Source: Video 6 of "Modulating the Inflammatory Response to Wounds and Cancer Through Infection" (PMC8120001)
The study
The authors film neutrophils and macrophages in live, anaesthetised zebrafish larvae near wounds or pre-neoplastic skin cells, with or without bacterial infection, and measure their behaviour with automated tracking.

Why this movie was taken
It covers local infection in cancerous larvae. Tg(kita:HRASG12V-GFP;lyz:DsRed;mpeg1:nls-Clover) larvae were injected under the skin, in the somite above the cloaca, at 3 dpf with control medium (left) or E. coli (right), and filmed on the flank 2 days later (5 dpf). Top row: confocal view; large green cells are pre-neoplastic goblet cells (PNCs), small green objects macrophage nuclei, magenta neutrophils; the grey background is probably brightfield. Middle row: software outlines of neutrophils (magenta/purple) with tracks. Bottom row: outlines of macrophage nuclei (green) with tracks. White lines are clone margins. Multicoloured lines are tracks; their colour code is not stated. Frames 2 min apart, printed clock 0 to 90 min; no scale bar visible.

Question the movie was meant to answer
How do neutrophils and macrophages move and interact with pre-neoplastic cells after local injection of control medium or E. coli?

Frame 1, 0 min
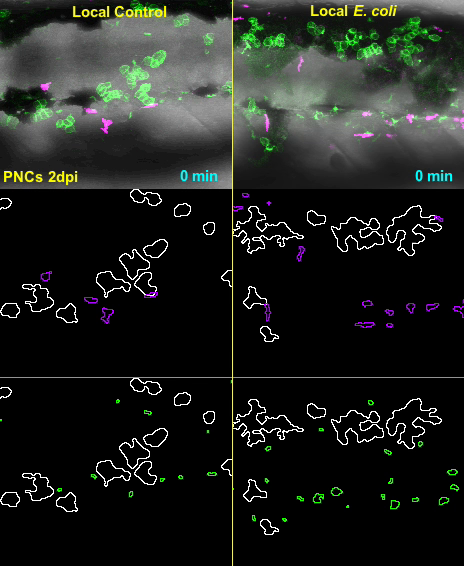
Two populations of innate immune cells share the larval flank with skin cells driven toward cancer by oncogenic HRAS. HRASG12V-GFP anchors to membranes, so the pre-neoplastic goblet cells (PNCs) appear as rimmed cells clustered into clones. Neutrophils carry lyz-driven DsRed throughout the cell. Macrophages carry Clover aimed at the nucleus, so some of their contacts with PNCs may go unseen, yet several small bright cells along the infected flank already show fine arms, as if enough label leaks into the cytoplasm, or engulfed GFP fills it, to reveal whole macrophages. In zebrafish generally, both cell types patrol tissue and follow damage or microbial cues: neutrophils move fast, while macrophages are usually slower and engulf bacteria and debris. Transformed skin cells also attract them, and can be partly engulfed (PMC3001901). The experiment asks whether a local bacterial stimulus, given two days earlier, changes how these cells move and engage the clones.

At the start, the E. coli larva already holds more immune cells: about a dozen outlined neutrophils against four in the control, and roughly twice as many macrophage outlines. Many of both lie in a band along the flank, away from the large clones, probably following a tissue seam or the infection site. A few neutrophils in each larva touch or border clones, and some are stretched, as crawling or confined cells often are. Bacteria are not visible, tracks have not begun, and one larva per condition cannot separate infection from individual variation.

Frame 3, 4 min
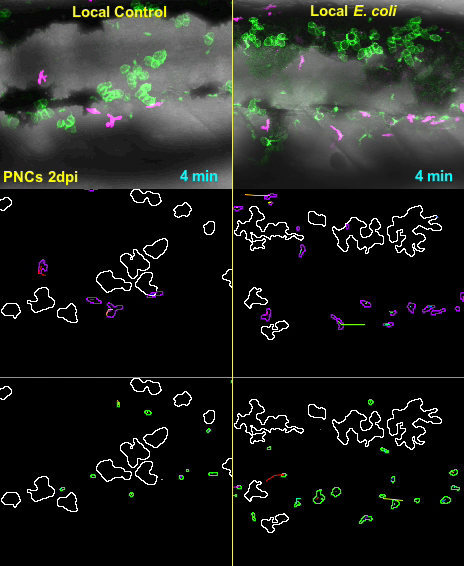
Neutrophils are crawling and constantly reshaping, while the PNCs stay put and most macrophage nuclei barely shift. In the E. coli larva, a stretched neutrophil below the flank band advances about a body length in the first 2 min, bunching up, then hardly advances and extends obliquely, as if choosing a new heading. Such bursts and turns fit actin-driven protrusion at the front followed by myosin-driven pulling-in of the rear, known from other neutrophils. Several neighbours in the band stay almost in place, probably held by local cues or confined by tissue. Control neutrophils also move: one becomes branched and another travels away from the nearest clone, so motility does not require bacteria.

A neutrophil stretched against a small clone in the infected larva shortens and loses its outlined contact, suggesting brief probing, whereas a control neutrophil stays at a clone edge. Of the macrophages, one nucleus near that small clone clearly migrates away; another long track lies among crowded nuclei and may be a linking error. Four minutes cannot yet show an infection effect.

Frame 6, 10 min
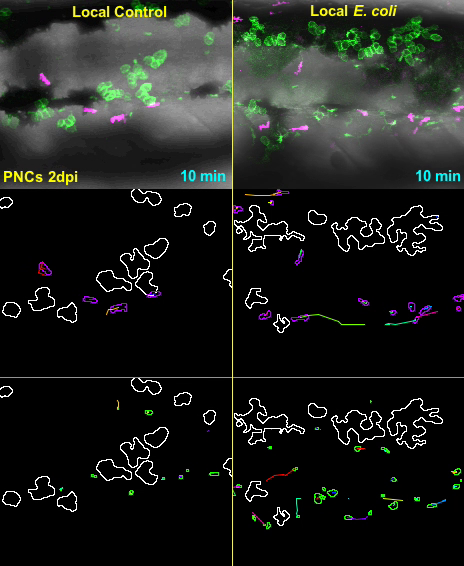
The travelling neutrophil in the infected larva has committed to a heading. It covers roughly a body length in the first 2 min, bunches up, then stretches again until its front comes close to a bright, branched GFP-bearing cell below the flank band. That cell is itself on the move: it leaves the side of a round PNC and crawls roughly a PNC diameter toward the oncoming neutrophil, so it is probably a macrophage rather than a clone. Cues from it, the clones or infection could be guiding the neutrophil, as could the tissue seam.

A second neutrophil breaks from the band, moving about a body length between 4 and 6 min, then fades, probably sinking out of the focal depth. The track that links its site to a faint neighbour that vanishes is probably a linking error. In the control, the branched cell becomes compact, one stays at its clone edge, and the one that had left its clone advances until 6 min, then slides back.

Most macrophages stay local, but the one that left the small clone in the infected larva keeps gliding away, and a branched cell beneath the band creeps along, its body leading a thin extension. Such arms suggest that the label can show whole macrophages here, although engulfed GFP or kita expression could also explain them.

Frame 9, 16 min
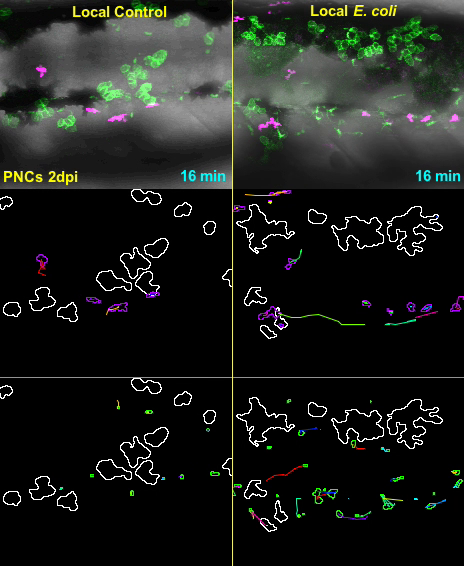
The travelling neutrophil in the infected larva has met another immune cell rather than a clone. Its front reaches the arms of the bright branched cell by 12 min. By 14 min it has bunched up above that cell, its tail still overlapping an arm, and by 16 min it has moved on far enough to touch the neutrophil resident beside the small clones, so the two form one outlined mass. The branched cell carries the outline of a small clone, but it had crawled here, whereas the round, rimmed PNCs beside it have not moved. Contact with a macrophage-like cell could have slowed the neutrophil, as could the resident: in other zebrafish work, clustering neutrophils recruit more with leukotriene B4 (PMC7372224), although two cells are not a swarm. The overlaps could also be cells at different depths.

Motility is again not confined to infection. The control neutrophil that had slid back moves off from its clone once more, by about half a body length, while another holds its clone edge. In the infected larva, the neutrophil below the upper clones moves farther from them and becomes two-lobed.

The macrophage that left the small clone is still gliding steadily away across the flank. One apparent jump near an upper clone, between 10 and 12 min, is followed by little movement and may be a linking error.

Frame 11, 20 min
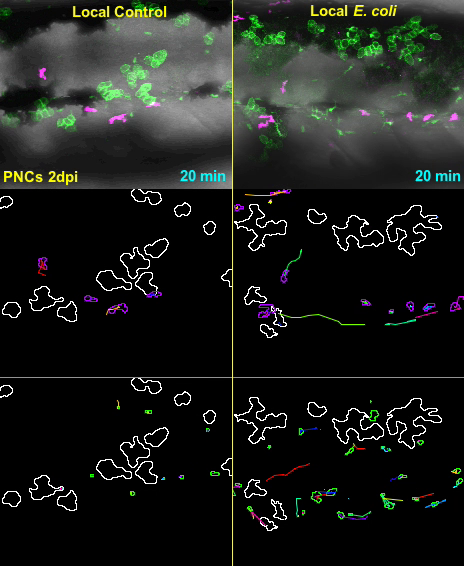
The travelling neutrophil is passing over the resident toward a true PNC clone, not settling with it. At 18 min it arches from the resident to the branched GFP-bearing cell, its rear end overlapping a long arm of that cell. By 20 min its front has swung over the resident and points to the lower edge of the neighbouring small clone of round PNCs. The resident keeps its place and shape, so one cell is moving past another. The arm at the neutrophil's rear could be adhesion or simple overlap; tethers between leukocytes and transformed cells are known from other larvae (PMC3001901), but this arm belongs to a macrophage-like cell.

A second neutrophil is now heading the same way. Below the upper clones it reshapes until 18 min, then advances about a body length, drawing its two lobes into a slender form. This is again a slow phase followed by a burst. Signals from PNCs or the other neutrophils could be drawing it, but one approach cannot exclude random patrol.

In the control, the neutrophil that had moved off from its clone stalls and reshapes, while another holds its clone edge. In the infected larva, the macrophage from the small clone continues its glide, and an elongated one appears below the upper clones by 20 min. The large new "nucleus" at an upper clone is probably a PNC, since the clone outline loses that same patch.

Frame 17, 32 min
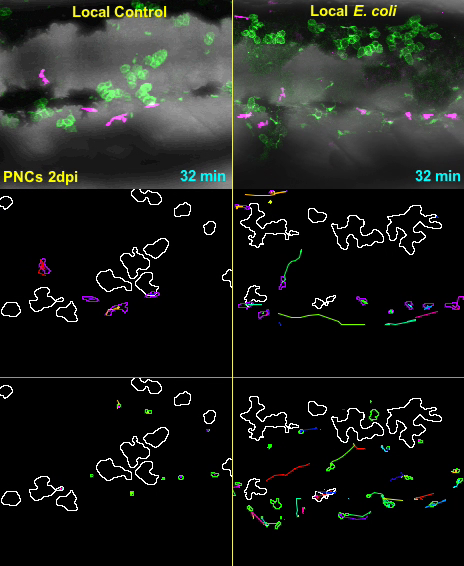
The travelling neutrophil has moved on from the resident and reached a clone of round PNCs. By 22 min it is stretched along that clone's lower edge, just separate from the resident, and it slides along the edge until about 30 min, covering about a body length. The resident stays compact in its old place. This was one cell passing another, not a gathering. In earlier work with the same oncogene, immune cells stay briefly at one clone and then visit adjacent ones, and contacts last from under a minute to over 90 min (PMC4585460); this journey fits such patrol. The second neutrophil stalls just short, spreading at 22 min and narrowing again, which argues against strong recruitment.

In the control, the neutrophil that had moved off drifts partly back and lengthens, while others mostly reshape in place, including one still at its clone edge.

One macrophage in the infected larva crosses from the underside of the upper clones toward the flank band, mainly between 20 and 26 min, then pauses. The macrophage gliding away from the small clone comes close to it at about 24 min. So macrophages too can travel far. The branched band cell is now outlined as a clone, leaving its identity unresolved. Small-clone outlines come and go while dim GFP persists, so PNC loss is unlikely.

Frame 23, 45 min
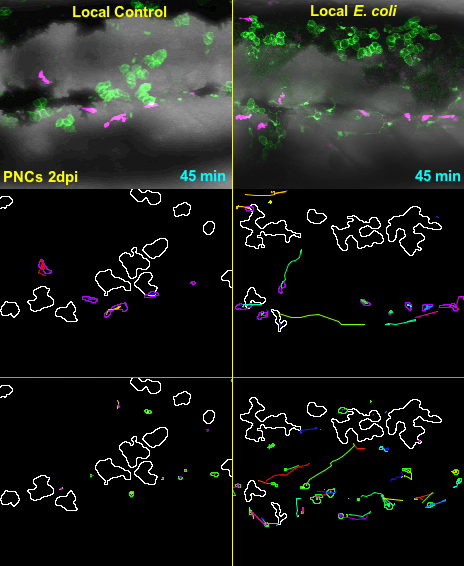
Macrophages are now the travellers in the infected larva, while most neutrophils in both larvae reshape without going far. The macrophage that left the upper clones ends its pause and covers its longest stretch between 32 and 38 min, moving obliquely toward the flank band as an elongated cell. By 41 min it is compact and nearly halted, just short of the branched GFP-bearing cells there. Near where it paused, a second, fainter macrophage heads back along the flank toward the small clones, retracing the outward path seen earlier. It may be the same cell returning, although its signal fades while the two are close and they could have swapped. Opposite headings over shared ground fit patrol along a tissue path better than one common attractant, though infection or PNC cues could still contribute.

The neutrophil that stalled short of the small clones creeps only a little farther, again arguing against strong recruitment, and the traveller keeps its place along the clone edge. In the control, a neutrophil also holds its clone edge. Prolonged residence therefore does not require bacteria.

Several GFP-bearing cells switch between macrophage and clone outlines while their GFP persists, so these are classification changes, not new clones or PNC loss.

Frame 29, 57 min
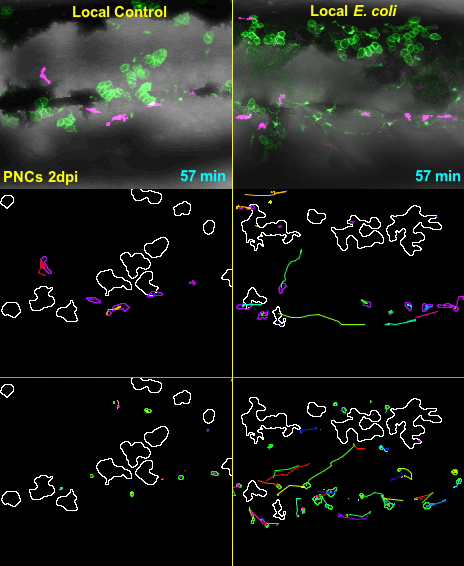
Macrophage-like cells are still relocating in the infected larva, while neutrophils in both larvae only reshape. The one heading back across the flank reaches the stalled neutrophil near the small clones by about 51 min and ends alongside it, in the region the outbound macrophage came from. Beneath the band, a bright GFP-bearing body that had sat at the end of a beaded strand since early on becomes slender, joined at 55 min by a thin process to the branched cells above. By 57 min it has moved about 1.5 PNC diameters along that process. A cell that extends a process and then draws its body along it would look like this, and macrophages in other tissues do so. The beaded strand stays behind, so it may belong to another cell or be material left by this one.

The macrophage that crossed from the upper clones stays just short of the branched cells, held perhaps by local cues, contact or confinement. The new track from it toward the small clone is probably a linking error, since its outline stays. Another macrophage to the tail side shifts along a short, curved path, fitting local patrol.

Neutrophils keep their places around the small clones and along the band. In the control, the neutrophil away from the clones stretches without relocating, while one still hugs the clone edge and appears to overlap a PNC. This suggests sustained contact, although depth could mislead, and again needs no bacteria.

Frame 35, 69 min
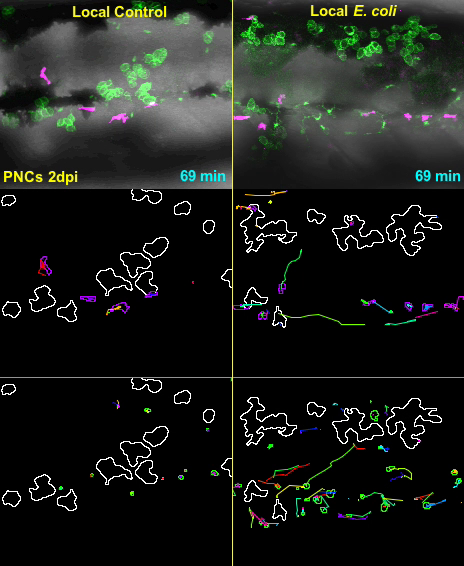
The branched GFP-bearing cells along the infected band are remodelling, while neutrophils in both larvae mainly sample locally. One of these cells had been wrapped as a closed ring about as wide as a PNC. The ring opens between 61 and 65 min and is a shallow cup with longer arms by 69 min. A phagocyte ending an engulfment could do this: in zebrafish spinal cord, microglia stay rounded while clearing a dead neuron and then branch again (PMC4553390). No cargo is seen leaving or being digested, so a cell that simply curls and uncurls fits as well. The body that slid along its process settles just below this cell by 59 min.

In the control, the neutrophil between the two clone groups flattens and creeps about a third of a body length toward the smaller clones, stopping short of contact. PNC cues could be drawing it, but it has swung back and forth like this before, so local probing is more likely. Another still holds its clone edge.

In the infected larva, one band neutrophil stretches along the flank without a clear run, and those near the small clones hold their places. The new long neutrophil track appears as a faint neighbour loses its outline, so it is probably a linking error. The macrophage that crossed the flank remains parked. The large "nucleus" at an upper clone appears, vanishes and returns as the clone outline changes, again fitting PNC misclassification.

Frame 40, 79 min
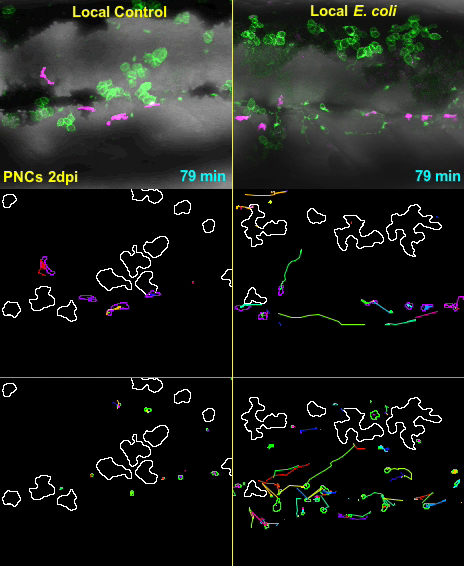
A second GFP-bearing cell in the infected band changes form in a way that suggests engulfment. Until 75 min it is star-shaped, with thin arms reaching out. By 77 min the arms on one side have gone and a round, rimmed compartment, smaller than a PNC, sits against its bright body, and it is still there at 79 min. A macrophage closing a cup around debris, or around a bacterium-laden or dying cell, would look like this, but the content carries no label, so a fold or vacuole is possible too. Its neighbour, whose ring had been opening, has lost it and is now simply branched.

Neutrophils are still probing locally. The control neutrophil between the clone groups pulls in the end nearest the smaller clones by 73 min, then pushes the same end out again by 77 to 79 min, with almost no net gain. This fits a protrusion that fails to become a stable front, and weakens the idea that PNC cues were drawing the cell in. Another neutrophil keeps its clone edge.

In the infected larva, the neutrophil stalled above the small clones advances barely at all, and the band neutrophils and the crossing macrophage stay put. The new fan of macrophage tracks near the small clones appears as GFP-bearing cells there switch between clone and macrophage outlines, so it probably reflects linking errors. Neutrophil residence with little travel therefore still characterises both larvae.

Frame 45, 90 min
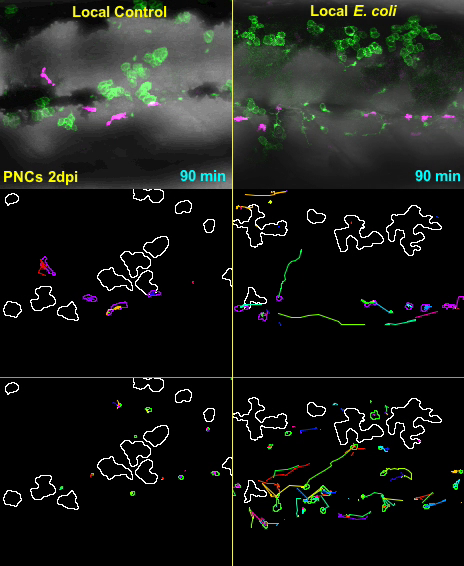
A macrophage-like cell is emerging from the upper clones, where the earlier crossing macrophage set out. Fine, beaded GFP-bearing arms reach out from beneath the PNCs, the strand at their base thickens by 86 min, and by 88 min a bright, arm-bearing body lies free of the clone edge. This sequence, arms first and body after, fits a macrophage crawling out. A tether or piece drawn from a PNC is also possible, since such tethers form between leukocytes and transformed cells (PMC3001901), and the PNCs above keep their places.

The stalled neutrophil in the infected larva finishes a slow crawl cycle: it pulls in its trailing end and becomes compact at its leading end, most clearly by 88 min, leaving it close to a branched GFP-bearing cell. Nearby cells could be guiding it, but one short step cannot show attraction. A dim neutrophil also comes into view below the band from 84 min, probably from another depth, so the visible count misses some cells. The rimmed compartment on the band cell persists.

In the control, the neutrophil between the clones shortens and lengthens without relocating, and another still holds its clone edge. The movie thus ends with more immune cells in the infected larva, but local probing and clone residence in both.

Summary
Neutrophils and macrophages patrol the larval flank among fixed HRASG12V skin clones, crawling in bursts separated by local probing. The E. coli larva already holds more of both at 0 min. One neutrophil there runs along the flank, stretching and bunching. It meets a motile, branched GFP-bearing cell at 12 to 14 min, passes over a resident neutrophil by 22 min, and then lines the edge of a small PNC clone to the end. A second approaches, stalls short at about 22 min, and then only creeps. Macrophages travel later and longer. One glides away from the small clone from 0 to about 24 min, and it or another retraces that path between 34 and 51 min. A second crosses from the upper clones toward the flank band from about 20 to 41 min, with a pause, then stays parked. Branched band cells relocate and remodel after 55 min, and another macrophage-like cell emerges from the upper clones by 88 min. In the control, one neutrophil moves off from a clone, backtracks and settles by about 30 min, another holds a clone edge for 90 min, and macrophages barely move. The PNCs keep their places; their changing outlines mostly reflect segmentation.

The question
The movie answers this partly. Cells of both types moved in bursts and then lingered. Neutrophils bordered clones for long periods in both larvae: from about 22 min at the infected small clone and throughout at the control clone edge, so residence does not need bacteria. Earlier work reports both brief visits and contacts over 90 min without infection (PMC4585460). The infected larva had more immune cells from 0 min and longer individual journeys, including two macrophage crossings absent from the control. However, an infection effect cannot be established: there is one larva per condition, clones differ in position, bacteria are unseen, and some tracks contain linking errors. No PNC was clearly engulfed or lost.

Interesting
1. Branched GFP-bearing cells lie along the infected flank but are not evident in the control. Two of them form rings: one is closed until 61 min and lost by 75 min, and another appears at 77 min and lasts to the end. They could be phagocytic cups, since zebrafish microglia round up to engulf and then branch again (PMC4553390). Macrophages also show arms in infected larvae without visible clones from the same study, so the shape alone does not imply PNC material. I am confident of the rings, not the cargo. A label for PNC nuclei or bacteria, with a cytoplasmic macrophage marker, would tell.

2. A travelling neutrophil met a macrophage-like cell and then another neutrophil, yet passed both and stopped only at PNCs, without a swarm. Swarm-promoting signals may be weak or absent two days after injection. I am confident it moved on, less sure it touched the others. Depth-resolved imaging, leukotriene B4 blockade and earlier filming would test this.

3. Macrophage-like cells left the same point under the upper clone by 20 min and again by 88 min. Macrophages may repeatedly exit there, perhaps after contacting PNCs. My confidence is moderate, because the second could be a strand drawn from a PNC. Photoconverting macrophages at the clone and following them for longer would tell.

